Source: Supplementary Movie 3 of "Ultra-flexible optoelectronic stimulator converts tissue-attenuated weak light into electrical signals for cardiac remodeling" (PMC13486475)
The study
The authors build a thin, flexible device that turns near-infrared light into voltage, and test its use for electrically stimulating heart muscle, in cultured cells, rats and pigs.

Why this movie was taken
It is part of the culture tests in which field strength and stimulation frequency are varied separately. Neonatal rat cardiomyocytes (from 1-day-old Sprague-Dawley rats, cultured 7 days) are loaded with the calcium dye Fluo-4 AM (green, brighter when calcium rises) and filmed by fluorescence microscopy. They grow on an interdigitated electrode: parallel gold fingers 100 µm wide, 300 µm apart, powered by light-driven modules under pulsed illumination. Stimulation is at 1, 2 or 3 Hz. A "1 Hz" label is in the first frame; the last frame shows a different field without a label, so the conditions are probably shown one after another, but this is not stated. The dark bands are not labelled. Field strength for this movie, frame interval and scale bar are not given.

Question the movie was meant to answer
Does the frequency of electrical stimulation affect the calcium signals of the cardiomyocytes, and if so, in what way?

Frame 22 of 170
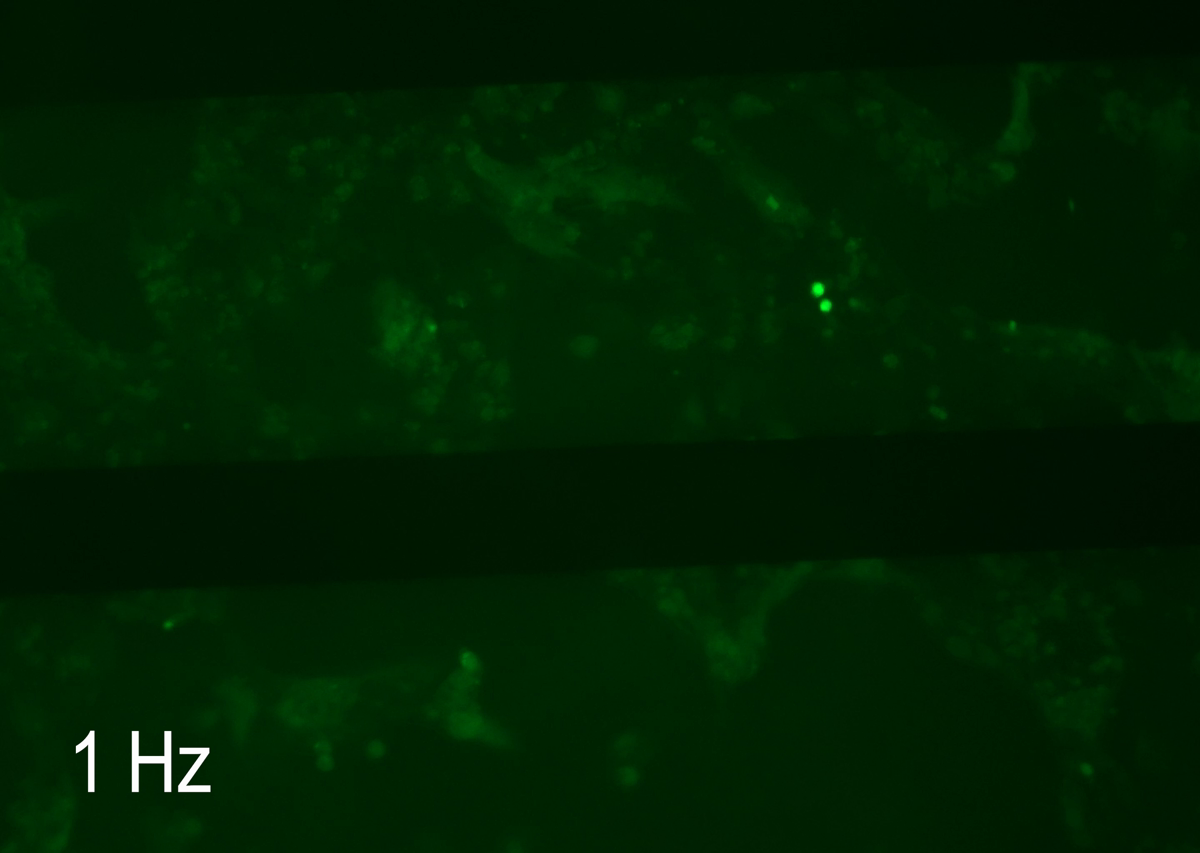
These neonatal rat heart cells normally turn electrical excitation into a calcium pulse. In cardiomyocytes generally, depolarisation opens L-type calcium channels, the entering calcium triggers ryanodine receptors to release more from the sarcoplasmic reticulum, and the rise drives contraction. SERCA and the sodium-calcium exchanger then clear it, while gap junctions pass excitation between touching cells. Fluo-4 reports the cytosolic rise. The experiment asks whether pacing at 1, 2 or 3 Hz changes these transients: cells may follow each pulse, skip beats, or fail to clear calcium fully between beats as the interval shortens.

Most of the culture, labelled 1 Hz, carries weak, fairly even Fluo-4 signal, as expected between beats. The large branched cell in the upper lane stands out and may be caught during a transient, but one frame cannot separate a transient from heavier dye loading. The cells form patches and strands with bare gaps between them, so coupling across the field may be incomplete, although cells hidden by the fingers could link them. They lie in lanes about three times as wide as the dark bands, matching the electrode spacing, so the bands are probably opaque gold fingers. Two intensely bright, round bodies are probably dying, calcium-overloaded cells or dye-filled debris rather than beating myocytes.

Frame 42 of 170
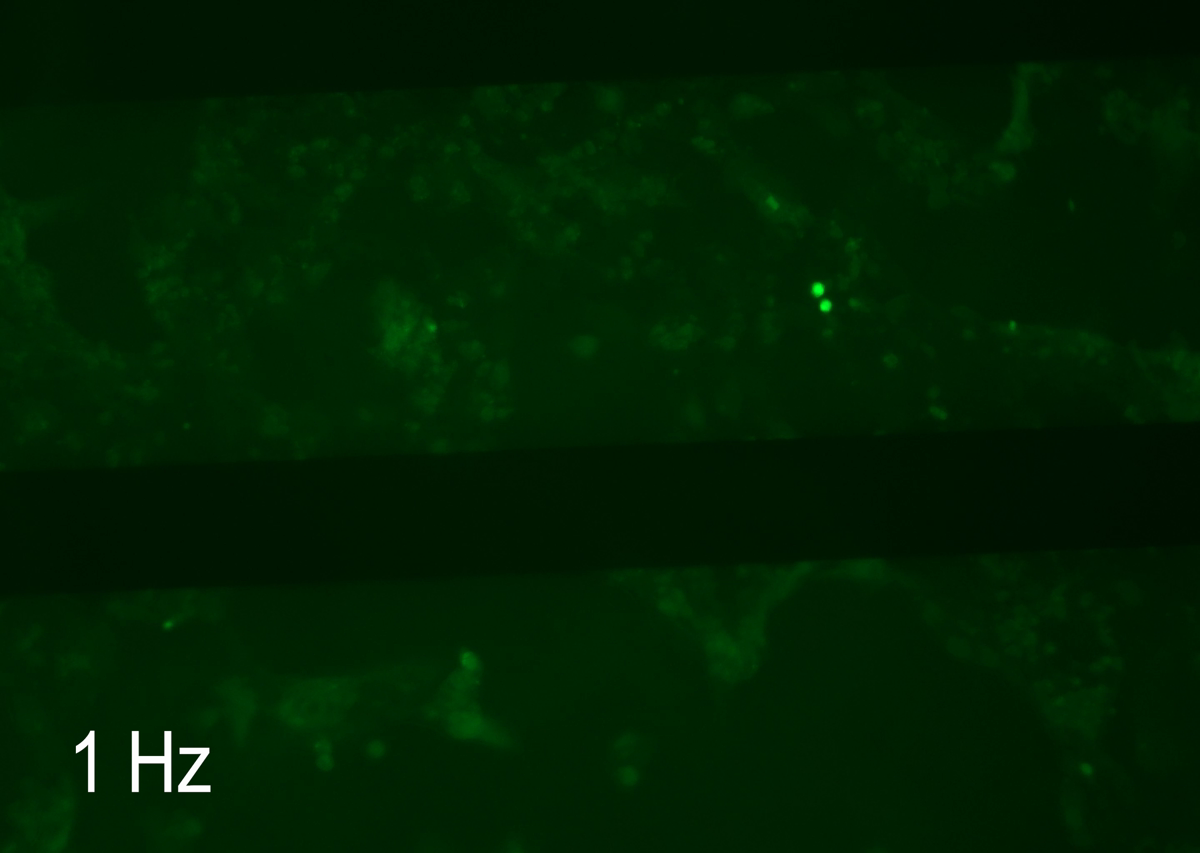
Most active cardiomyocytes share a fairly quick rhythm, while one group beats separately. The V-shaped strand beside the central electrode finger raises calcium and clears it three times, its Fluo-4 signal peaking near frames 24, 31 and 38, and cells at the far left of the upper lane rise with it. The large branched cell across the finger was already high at the start and peaks at 30 and 36, level with or slightly ahead of the strand. Signal returns close to its starting level each time, which suggests that SERCA and the sodium-calcium exchanger clear most of the calcium between beats.

The elongated cells in the lower lane fire only once, at frame 30, with an abrupt rise and a decay lasting about ten frames, so their clearance is slower or their release longer.

The near-common timing could come from the field or from coupled spontaneous beating: in the study's own culture without a field, cells on both sides of a finger also flash together. Each exposure is held for two frames, so offsets of two frames are barely resolved. Without a frame interval, 1:1 capture at 1 Hz cannot be confirmed. The two round bodies stay constantly bright, supporting dead cells or debris.

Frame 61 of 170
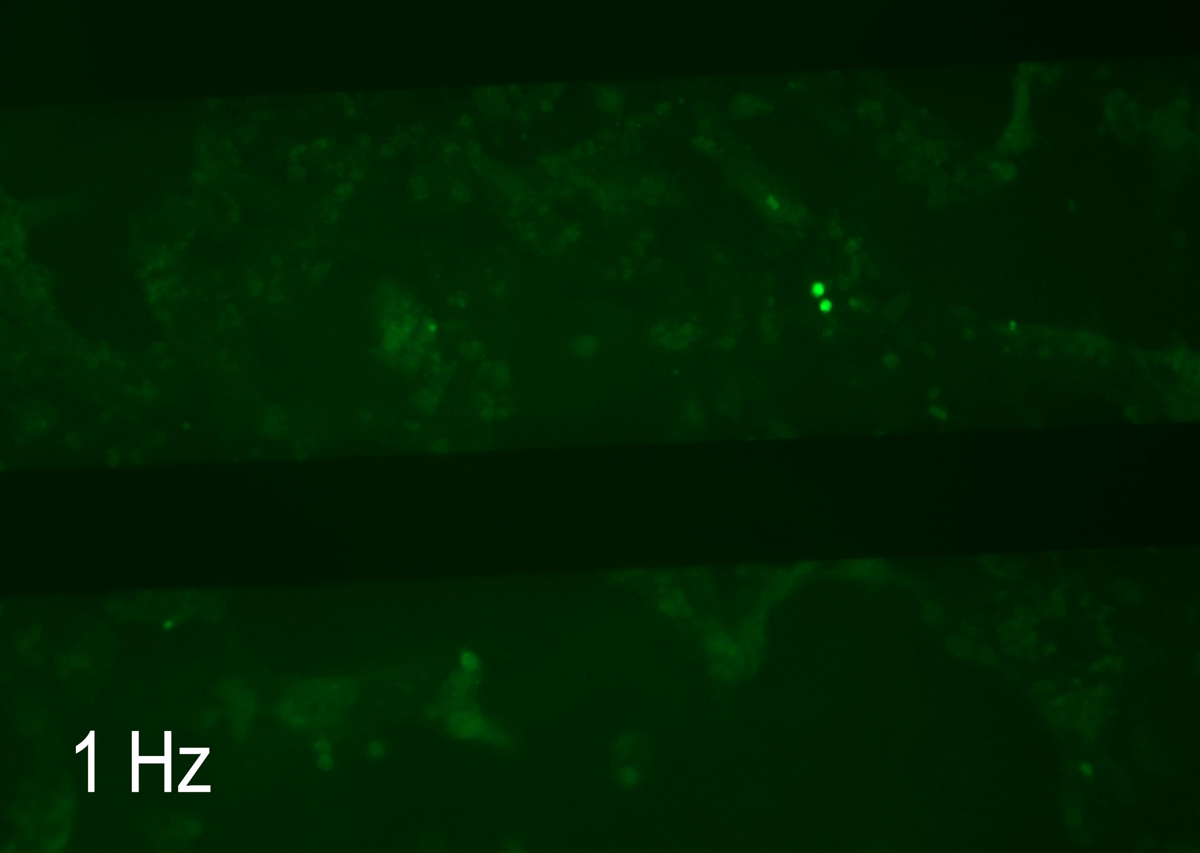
The cardiomyocytes complete two more calcium cycles in this interval, but not all cells take part in both. The V-shaped strand by the central finger and the large branched cell across it, in the upper lane, rise together in Fluo-4 at frames 46 and 54 and are low again by 60. Their spacing has steadied at about eight frames, and the far-left cells of the upper lane keep nearly the same timing. The branched cell decays about as fast as the strand, so there is no sign that it clears calcium more slowly.

The elongated cells in the lower lane, left of the strand, are still low at the strand's first peak, flash two frames later at frame 48, decline gradually until about 56, and show no second rise. This is their second transient, 18 frames after the one at 30, whereas the strand has peaked twice more in that time. They may beat spontaneously at a slower rate, or answer only some pulses because the local field is near their threshold.

So even under the 1 Hz label, timing varies between cells. Rising and falling signal without lasting build-up suggests calcium handling remains intact.

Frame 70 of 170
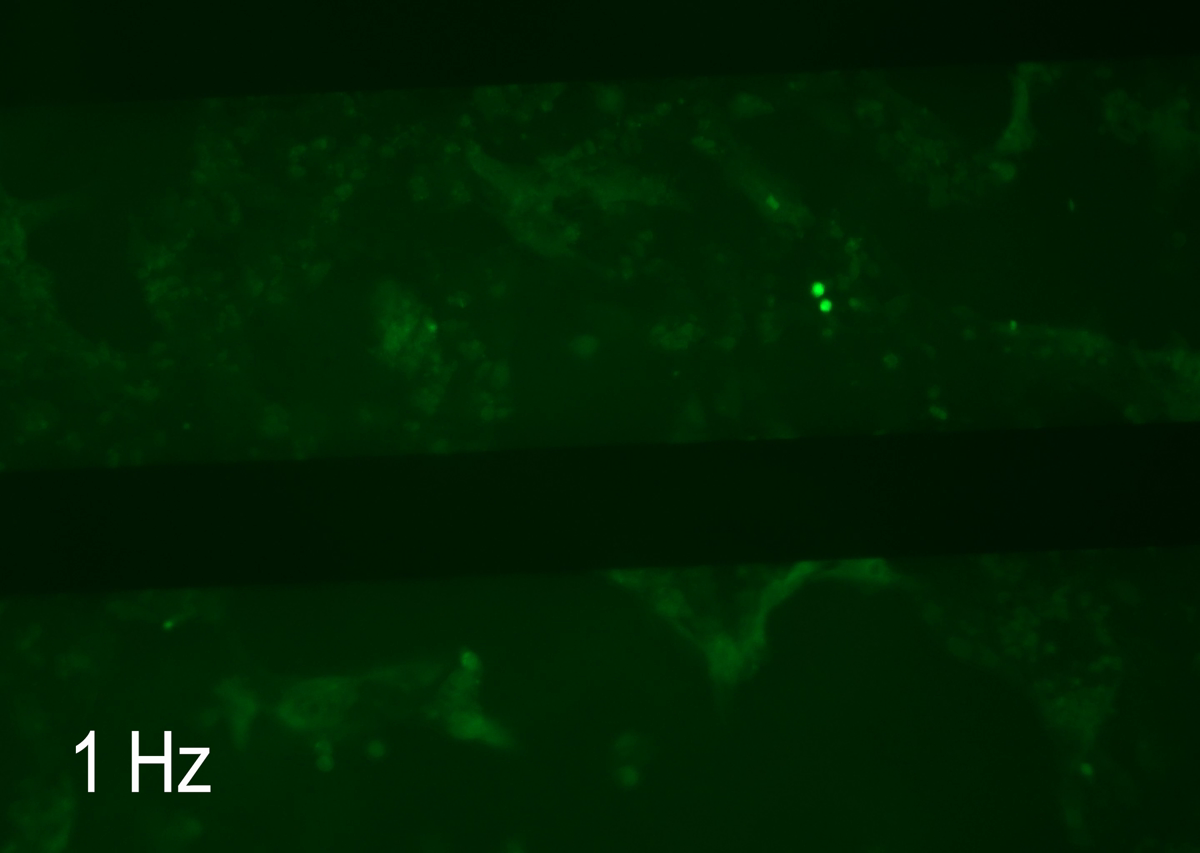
The cardiomyocytes are running on at least two rhythms. The V-shaped strand raises its Fluo-4 signal abruptly at frame 62, clears it over several frames, then jumps again at 70, keeping its eight-frame spacing. A fast rise and slower decay fit triggered sarcoplasmic reticulum release followed by slower clearance through SERCA and the sodium-calcium exchanger. The branched cell across the finger fires with the strand at 62, shows a shoulder near 66 and has risen only partly by 70, so their agreement is looser here. The far-left cells of the upper lane peak about two frames after the strand, at 64.

The elongated cells in the lower lane stay dim during the first strand transient, flash strongly at frame 66 while the strand is dim, and are already fading as it fires again. Their flashes now fall at 30, 48 and 66, a regular 18 frames apart. That is not a whole multiple of the strand's eight, and they slip steadily later relative to it, so skipped beats of a shared pulse train fit poorly; they are probably firing spontaneously, as neonatal myocytes often do. Under the 1 Hz label, pacing does not synchronise the whole culture.

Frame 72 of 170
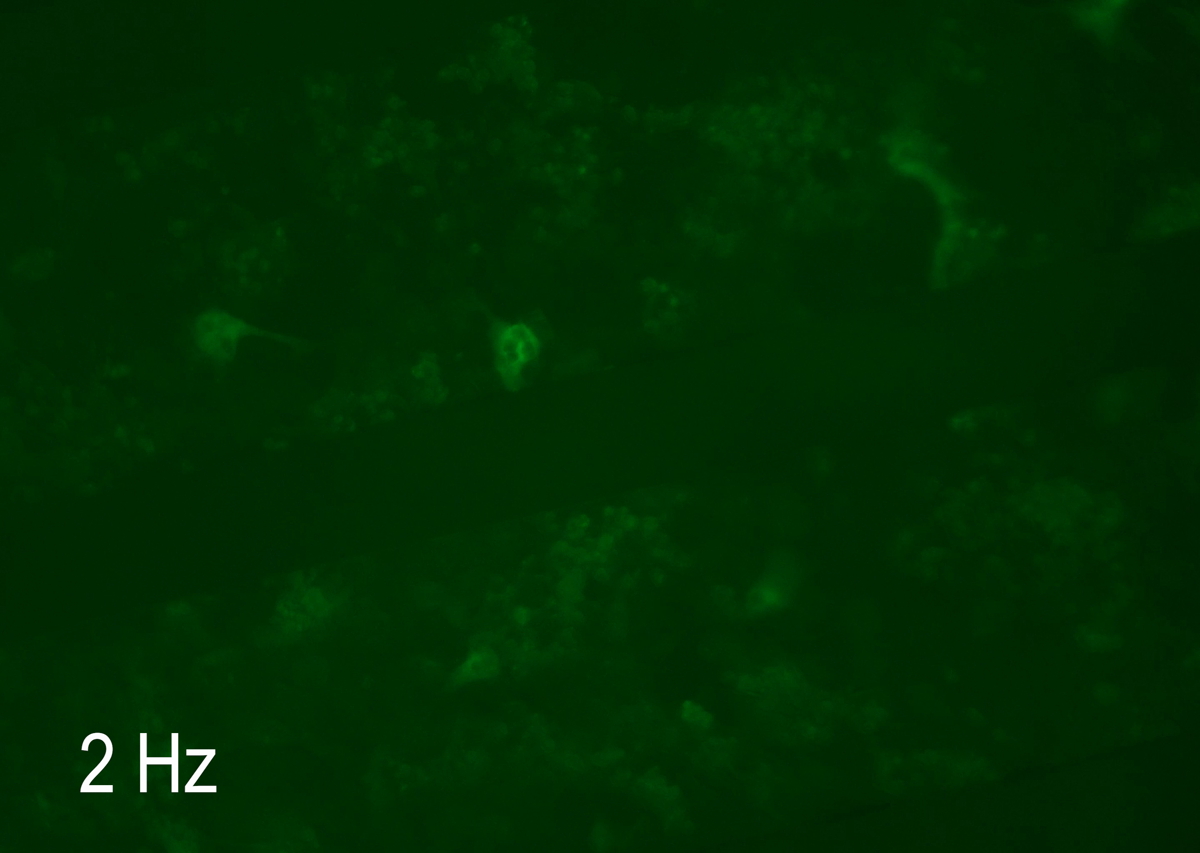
The culture is now under the 2 Hz label, but these are different cardiomyocytes in a new field, so the change from the last frame is a cut and not a response to faster pacing. Pulses at 2 Hz come every 500 ms, half the 1 Hz interval. In cardiomyocytes generally, this leaves SERCA and the sodium-calcium exchanger less time to clear calcium, so resting calcium may rise, transients may shrink, or cells may drop beats.

Most patches here carry weak Fluo-4 signal, while a curved, elongated strand in the upper lane and a few separate cells are brighter; one frame cannot show whether they are mid-transient. The compact cell beside the central finger has a bright, ring-like interior with dark pockets, probably from vacuoles or dye trapped in organelles, so it may be stressed. Wide gaps separate many cells, but coupling through thin or poorly loaded cells, or through cells hidden by the finger, cannot be excluded. Background is higher even over the finger, so brightness cannot be compared with 1 Hz; timing within this field must supply the evidence.

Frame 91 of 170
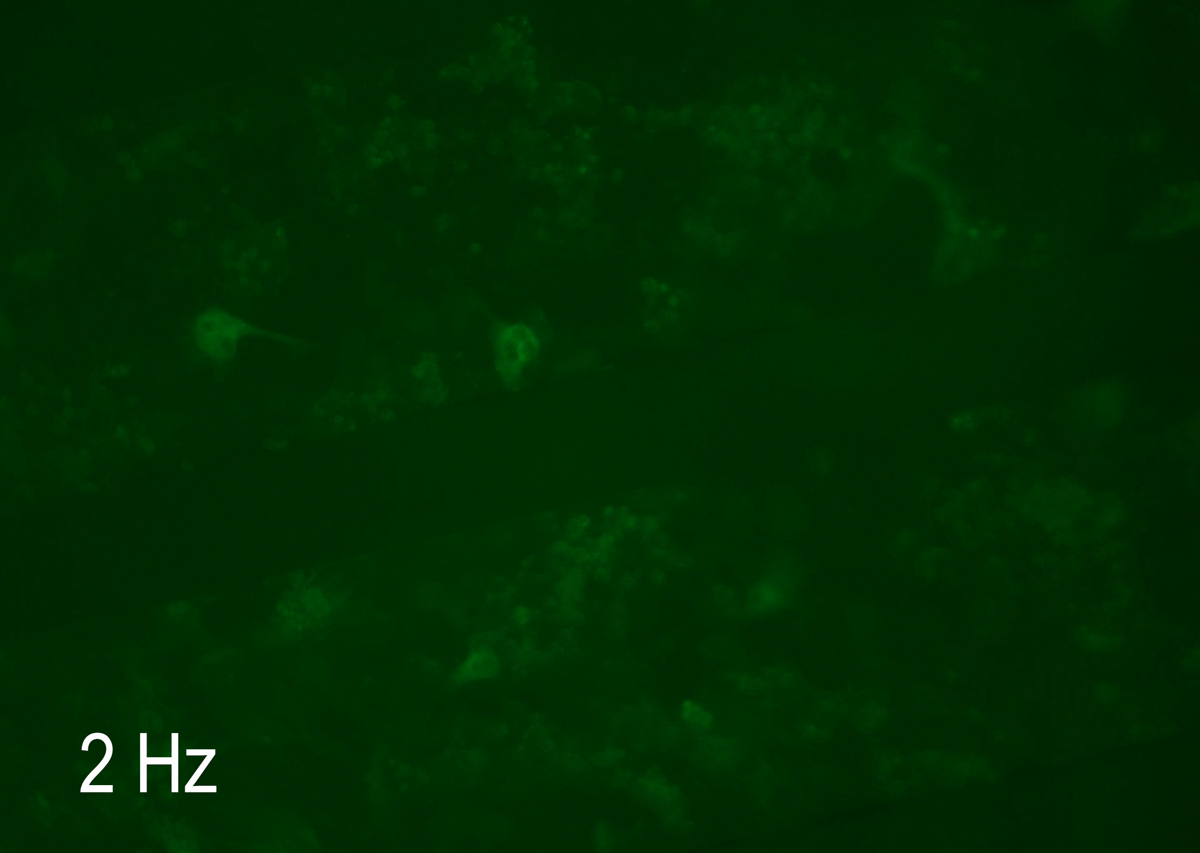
The responsive cardiomyocytes already beat on one common, quick rhythm under the 2 Hz label. The ring-like cell beside the central finger and a small cell across the finger raise their Fluo-4 signal at frames 74, 80 and 86 and clear it between. The tailed cell peaks at 74, 78 and 86, and the curved strand, high at the start, rises again at 78 and 86. These differences are no larger than one exposure, which is held for two frames, so the cells may be firing on the same beats. The ring-like cell is therefore alive and handling calcium despite its vacuole-like interior.

The rises come about every six frames, closer together than the strand's usual eight under 1 Hz. If the frame interval is the same, these cells beat faster, as following 2 Hz would require, but a different field with a faster spontaneous rhythm could look alike.

Signal falls between rises without stepwise build-up, so SERCA and the sodium-calcium exchanger appear to keep pace. Most patches show no clear transient and only fade slightly, as bleaching would produce. They may hold non-myocytes, uncaptured myocytes or poorly responding cells.

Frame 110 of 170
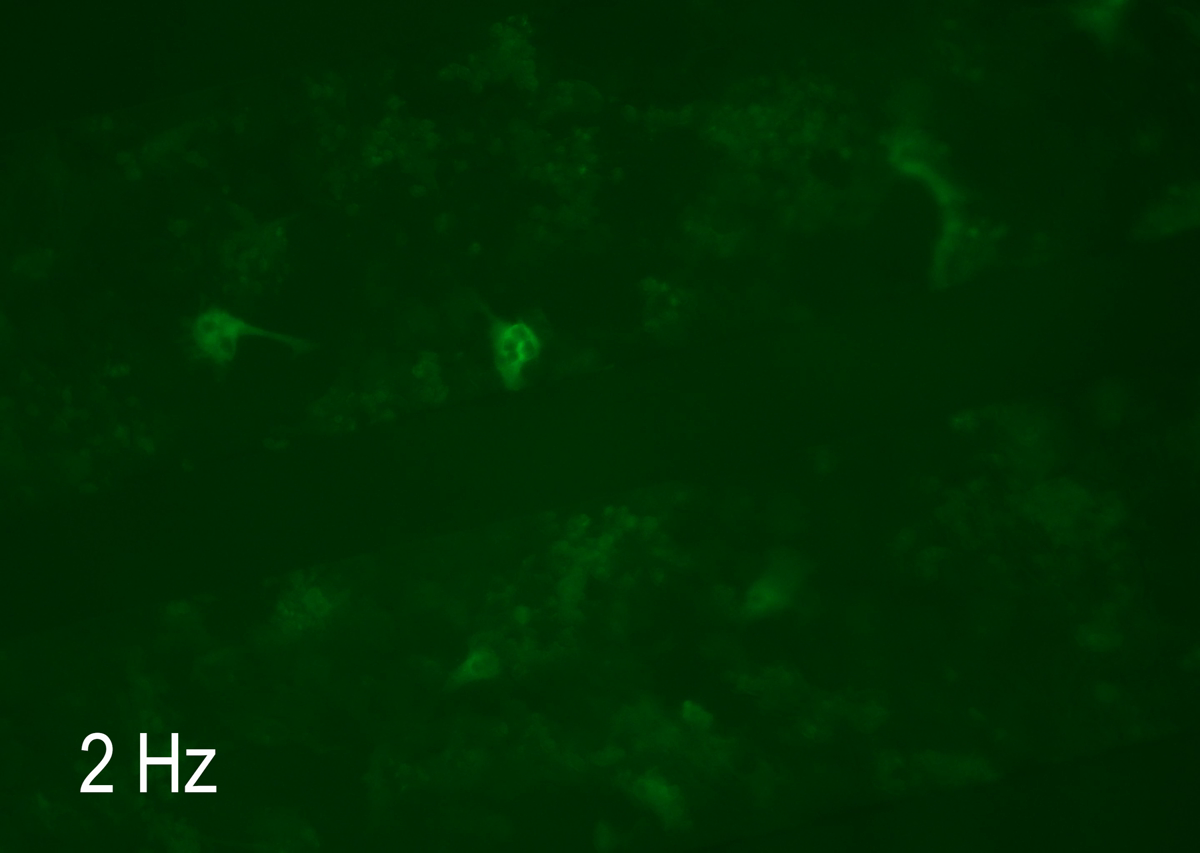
The responsive cardiomyocytes hold their common rhythm. The ring-like cell, the tailed cell and the curved strand raise and clear calcium together, with Fluo-4 peaks at frames 92, 96 and 104, and are at a fourth peak now. The spacing remains about six frames on average. A cell across the central finger in the lower lane peaks within an exposure of them at 92, 98 and 104, but is still rising now. Neighbouring patches do not pulse, so this is not a change in illumination. Each beat probably reflects L-type channel opening and triggered sarcoplasmic reticulum release.

Regular, near-simultaneous firing across wide gaps and a finger would fit shared field pacing, but does not prove it, because coupled cells can beat together without a field. The steadiness of the interval is the better argument, and even that could be an intrinsic rhythm.

The peaks are similar, without clear alternation or progressive build-up, so SERCA and the sodium-calcium exchanger appear to keep pace. The ring-like cell stays fairly bright between peaks, from incomplete clearance or trapped dye. Most patches remain silent, and without pulse timing, following each 2 Hz pulse remains unproven.

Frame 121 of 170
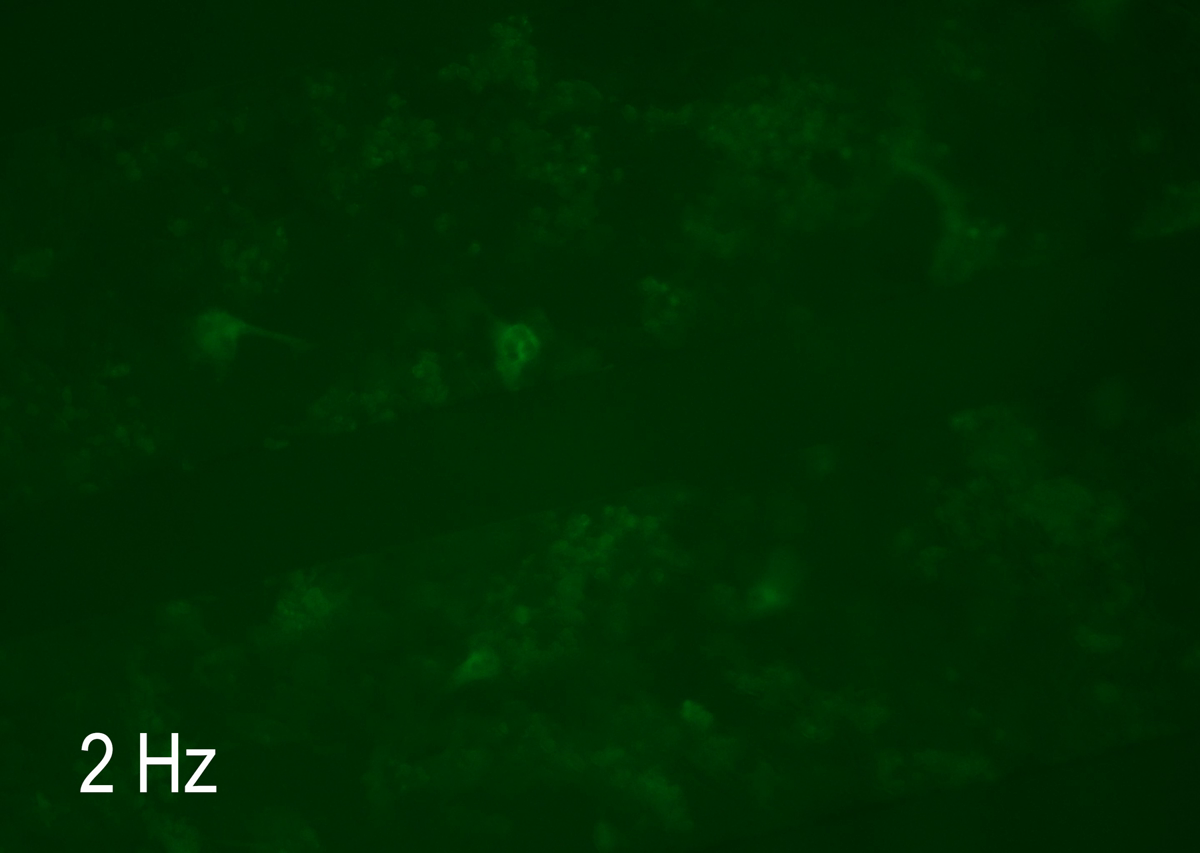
The responsive cardiomyocytes hold their rhythm: the ring-like cell, tailed cell and curved strand clear calcium from the last peak, fire again together six frames later, at 116, and are back to their low level now. The second Fluo-4 peak is about as high as the first, with abrupt release and slower removal, so sarcoplasmic reticulum stores probably refill between beats.

The lower-lane cell across the finger repeats at the same spacing but now peaks about two frames, or one exposure, after the others, although it was roughly in step before. Possible reasons are slower calcium release or excitation at the pulse's end, since field polarity differs across a finger; independent beating also remains possible. Another lower-lane cell was bright at the first peak but gives only a weak, late rise near the second, so it probably missed or partly missed a beat.

The six-frame spacing has now lasted through the whole 2 Hz stretch and is shorter than the strand's usual eight under 1 Hz, though not half of it. The main rhythm is therefore faster here, but a doubled beating rate is not shown.

